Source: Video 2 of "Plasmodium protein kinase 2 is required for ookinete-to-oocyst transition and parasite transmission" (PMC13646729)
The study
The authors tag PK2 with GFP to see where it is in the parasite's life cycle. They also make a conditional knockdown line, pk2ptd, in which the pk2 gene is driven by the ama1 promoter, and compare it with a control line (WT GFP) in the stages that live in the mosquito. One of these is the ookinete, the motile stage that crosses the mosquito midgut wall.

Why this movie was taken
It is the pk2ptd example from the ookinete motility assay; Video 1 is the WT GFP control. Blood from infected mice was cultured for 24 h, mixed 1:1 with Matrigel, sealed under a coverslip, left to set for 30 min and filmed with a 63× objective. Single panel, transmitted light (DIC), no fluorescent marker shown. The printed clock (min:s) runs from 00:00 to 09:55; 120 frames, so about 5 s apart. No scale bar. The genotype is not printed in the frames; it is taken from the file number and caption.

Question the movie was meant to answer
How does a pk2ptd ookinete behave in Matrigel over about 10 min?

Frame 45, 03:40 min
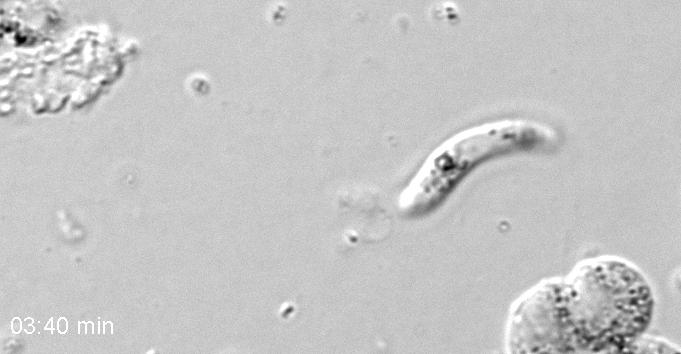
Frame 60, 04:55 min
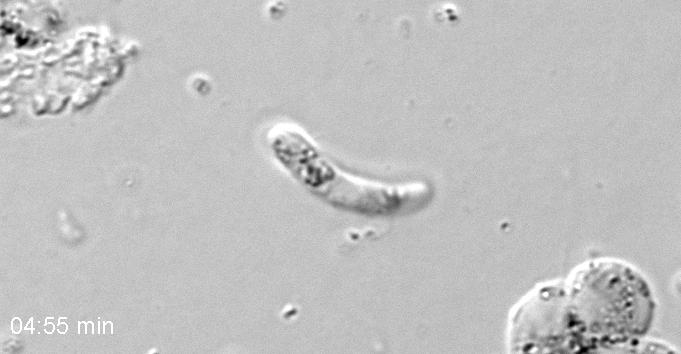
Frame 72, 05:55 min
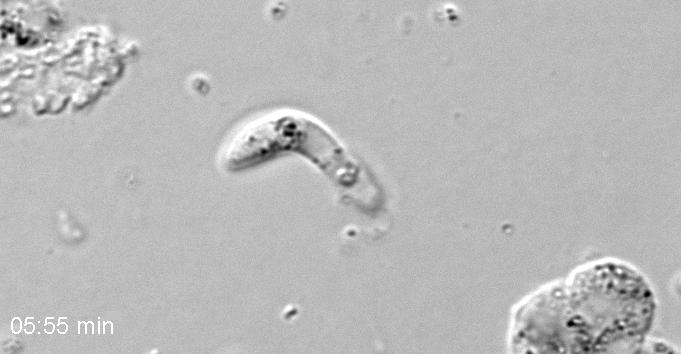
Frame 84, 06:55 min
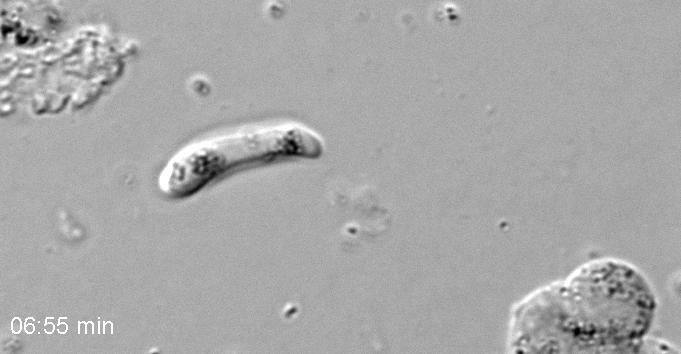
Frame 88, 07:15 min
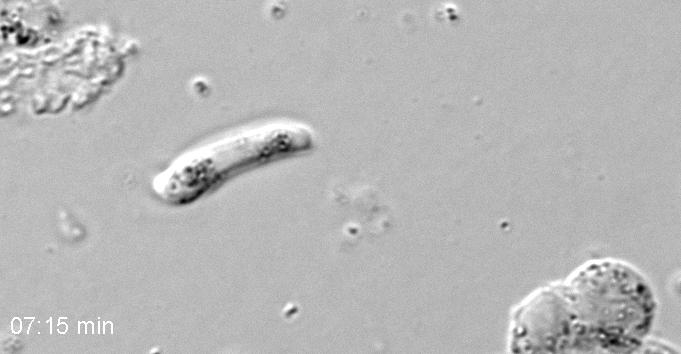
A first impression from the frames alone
Each bend reversal follows a slowdown, and forward movement often picks up as or after the new bend forms. Seen: projected advance slows at about 03:00-03:20, 04:40-05:00, 06:35-07:15 and 08:55-09:20. Each time the front then bends the other way, at about 03:45, 05:05, 07:25 and 09:20-09:40. Faster movement follows at 03:50-04:10 and 05:55-06:05, and less clearly at 07:20-07:30, where tip swing contributes. The notes treat the slow phases as motor fluctuation. The repeated order suggests a phase-linked cycle. Inference: adhesions or gel may load up until the twisted body rolls into a new helical turn, or the cell may travel partly along the viewing axis just before each flip and only look slow. The second explanation would mean the apparent late motility loss is partly geometric.

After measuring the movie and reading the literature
Malaria ookinete slows repeatedly as it corkscrews
One PK2-depleted malaria ookinete corkscrewing through gel moves in bursts, but only two of its four roll-overs clearly follow a slowdown, and most slowdowns are not followed by a roll-over.

The test that would settle this, three-dimensional speed against roll angle in many cells, cannot be run: there is one mutant cell with four reversals, no z-stack, and a WT cell with none. The order claimed by the first reader clearly holds at 2 of the 4 reversals.

An ookinete is a curved cell that screws itself through gel; from one side, each half-turn looks like the bend flipping over. Here the front half flips at 3:40, 5:00, 7:15 and 8:50, and the rear half follows 15-45 s later in 4 of 4 cases (frames). The body slides only 16-33 px meanwhile, so I infer that it rolls.

Speed along the cell's own midline does rise and fall: 67 to 171 px/min around the first flip, 29 to 60-71 around the third. At the second flip the lowest speed comes during or after the roll; at the fourth, as the front turns against the granular mass. Of nine speed minima, three are followed by a flip within 30 s. Randomly placed events show as deep a dip before all four front flips 8-24% of the time. Leaving out the fourth flip, chosen after the fact, gives 1-10%. The test finds planted halvings in 288 of 300 simulations, so a strong, constant rule is unlikely; a weaker one is not excluded.

Projection is a small part. The cell looks 11-13% shorter in two open-gel slow phases, as an edge-on crescent would, but not in two others. Uniform tilt would correct 29 px/min to 34, and a longer assumed cell also corrects the fast phase. Length does rise with speed (rho 0.29-0.55), so shape or projection contributes. Late slowing is therefore mostly not tilt, though debris contact may add.

Adhesion or gel strain is untested. Path between flips is unequal (155, 127, 87 px), and speed does not follow the rate of bending.

The paper text and review file report mean tip velocity only; Fig 3 could not be opened. Its two example cells run opposite to the group result, which concerns the examples, not the group data.

The nearest paper opened is Leung 2014 on Toxoplasma, where bursts linked to curvature and torsion were measured in 3D; helical ookinete gliding itself is established. What is left is uneven corkscrew gliding in one cell, with an unproven link to rolling.

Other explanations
These are the alternatives to the 0.70 above; together about 0.30.

1. Speed truly coupled to roll phase (a slow phase before each half-turn, a burst after). About 0.15. For: reversals 1 and 3; 1-10% by chance if the fourth event is dropped. Against: reversals 2 and 4; 6 of 9 minima with no reversal in the next 30 s; 8-24% with all four; unequal path between front reversals (155, 127, 87 px) and no relation of speed to rate of bend change (rho -0.16, P 0.15). Load-and-release by adhesions or gel is one possible cause and is wholly untested (no adhesion or force marker).

2. Slowdowns mainly geometric. About 0.06. For: cell looks 11-13% shorter in two open-gel slow phases. Against: length bound; two slow phases without shortening.

3. Obstacle contact causing the slowdowns. About 0.07. Likely to add at 8:55-9:20 and perhaps early, beside the lower-right cells. Against: dips at 3:00-3:20 and 6:35-7:15 are in open gel.

4. Drift, focus or spliced frames. About 0.02. Debris-registered tracks keep the swings.

Motor fluctuation unrelated to rolling is not a separate rival: it is one way the favoured reading could be true.

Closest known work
PMC3906025 (opened; Leung et al. 2014), nearest: Toxoplasma tachyzoites in Matrigel, tracked in 3D, show velocity oscillating in bursts, with curvature and torsion rising as they slow, then a repeat or a pause; 'periodic but irregular helices'. Same: bursts along an irregular corkscrew in gel. Differs: another genus, wild type, true 3D, 60 s records.

PMC4286792 (opened; Kan et al. 2014): P. berghei ookinetes in Matrigel, 3D left-handed helices, period 1.6 +/- 0.4 min, 10.5 um/min. Same cell and gel. Differs: passages read give no speed against helix phase. Here front reversals are 80, 135 and 95 s apart.

PMC3402405 (opened): 84% of motile WT ookinetes glide helically in Matrigel; IMC1h-KO go straight.

PMC8033522 (opened): ookinetes between gels; no speed phase in the passages read.

Left as new: at most, uneven speed during corkscrew gliding in one pk2ptd ookinete. A link to roll phase is not established.

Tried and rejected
Early masks that lost the cell and a first midline with false end jumps were replaced. A low-threshold WT tip trace missed the tip; replaced in a check. A first robustness run returned no output; rerun as a check. Equal path per half-turn: not seen (155, 127, 87 px). Speed following rate of bending: not supported. Speed following total bend: weak (rho 0.21, P 0.07). Slowdown wholly tilt: disfavoured by length. A consistent halving before every reversal: disfavoured, since planted ones are found in 288 of 300 simulations. Five searches on parasite gliding gave no ookinete speed-phase paper.

